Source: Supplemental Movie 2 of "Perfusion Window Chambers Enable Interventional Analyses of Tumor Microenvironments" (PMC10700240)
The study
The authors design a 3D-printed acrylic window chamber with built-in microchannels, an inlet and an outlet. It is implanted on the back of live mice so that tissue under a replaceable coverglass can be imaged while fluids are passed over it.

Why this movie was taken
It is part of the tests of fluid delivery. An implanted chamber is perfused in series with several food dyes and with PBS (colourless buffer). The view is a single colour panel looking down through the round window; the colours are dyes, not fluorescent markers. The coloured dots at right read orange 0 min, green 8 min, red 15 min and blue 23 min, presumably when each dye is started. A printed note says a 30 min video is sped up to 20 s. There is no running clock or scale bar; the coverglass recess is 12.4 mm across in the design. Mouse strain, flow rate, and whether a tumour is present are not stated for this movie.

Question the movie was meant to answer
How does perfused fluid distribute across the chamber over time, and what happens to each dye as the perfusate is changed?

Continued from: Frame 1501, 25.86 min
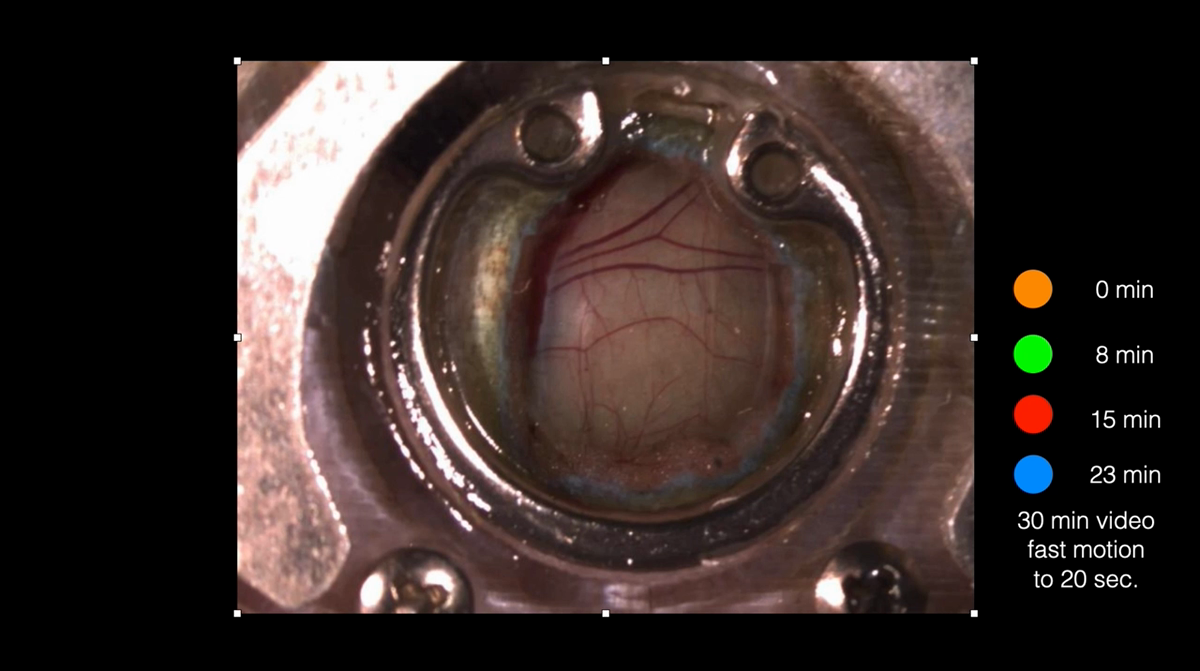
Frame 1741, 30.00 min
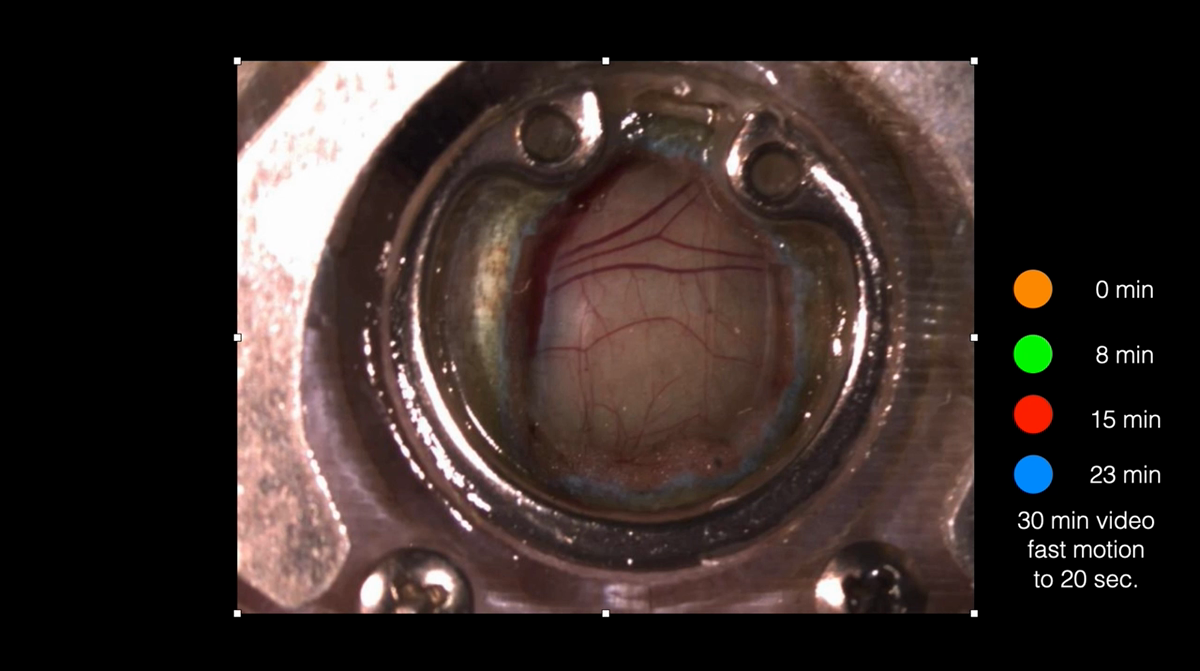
The skin shows no change over these four minutes because the picture remains a held frame: the venules, arching vessel, blood band, blue-tinted rim and even the reflections stay exactly the same, although a living mouse's skin would shift slightly with breathing. This interval is therefore no evidence that tissue dye resists washing, that bleeding has stopped, or that vessels stay stable.

The firmer conclusions come from earlier. Convection carried each dye across the skin within seconds to tens of seconds, entering mainly from one side or from near the ports; the far end usually exchanged last, and washing took minutes. Most colour over the skin was therefore mobile surface fluid. The cut rim took on the tint of successive dyes and ended bluer than before the first one, so some dye is probably held there, on top of an older residue. Vessels showed no lasting change in course or apparent width, but blood spread about 2 mm along the cut margin during the blue exchange and wash. The movie cannot test leakage from vessels, blood flow or depth of dye entry.

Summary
Perfusate bathes the exposed deep face of living mouse back skin outside its blood vessels, so cells there meet two supplies: blood within the vessels and fluid passing over the surface. The run itself occupies about 1.3 to 22.8 min of the frame times; the opening shows tissue from the end of the run, and the close is a held frame. Convection carried each dye across the skin. Orange covered it between about 1.6 and 2.05 min and cleared in two stages from about 4.2 min. Green entered at about 8.3 min, deepened until about 10.1 min and largely washed off by 12 min. Red entered at about 13.3 min and faded from about 15.1 min. Blue entered over the venules at about 18.65 min, deepened until about 20.45 min and was mostly gone by 21.8 min. The far end usually exchanged last, while the cut rim kept colour after the skin cleared. From about 20 min dark-red blood spread about 2 mm along one cut margin. Vessels kept their courses and apparent widths; their colour changes are best explained by overlying dye. If the moving part is the printed 30 min, true durations are about 1.4 times those given, and green, red and blue arrive between one and two minutes after their labels, as a tubing delay would predict.

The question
The movie answers this partly. It shows clearly that each dye reaches the whole visible skin surface, although unevenly: orange, green and red appear first on one side, and at 18.83 min the venule region is grey while the far end remains red-brown. Each dye is then largely replaced, either by probable buffer or by the next dye. Orange is thinning but still present at 6.97 min, green is fading from the skin but holds at the rim at 11.03 min, and by about 22.6 min the skin is near its colour at 1.52 min. Buffer steps are unlabelled, and the inlet is inferred, not marked. Surface colour cannot show how deeply dye enters tissue or whether blood or lymph removes it.

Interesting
First, the cut rim was grey-blue before the first dye, then teal, pink-red and finally a clearer blue beside cleared skin. Injured matrix or clot may take up dye more than intact fascia. Retention through each wash is fairly certain, but it is exchangeable, and binding is a guess. Sectioning unstained tissue after one fluorescent tracer and a long wash would test it.

Second, blood advanced along the margin during the blue exchange and wash, with a sharp edge that kept its colour. That it moved is certain; fresh oozing, pooled blood being displaced, or an effect of flow pressure are guesses. Labelling the plasma or red cells and repeating the run at several flow rates, with a no-flow control, would separate them.

Third, orange and red left a visible tint over the skin for more than three minutes of washing, whereas green and blue mostly cleared within about two. Orange paused for nearly a minute, so interrupted flow explains part; red and orange may also enter tissue more, or simply be seen at lower concentrations. The difference is moderately certain, its cause is not. Randomising dye order at a measured flow rate, with depth imaging, would test this.

Fourth, the far end usually exchanged late, and a pink band around the arching vessel briefly resisted blue. Cells there may meet a drug later and more dilute. Delay at the far end is quite certain; the band was seen once, and tissue relief is a guess. A companion movie of the same study compares 4- and 8-channel designs, and the 4-channel one keeps bands of signal for longer, so channel layout probably matters. Bead tracking, surface profiling and a fluorescent cell-uptake probe would test this.

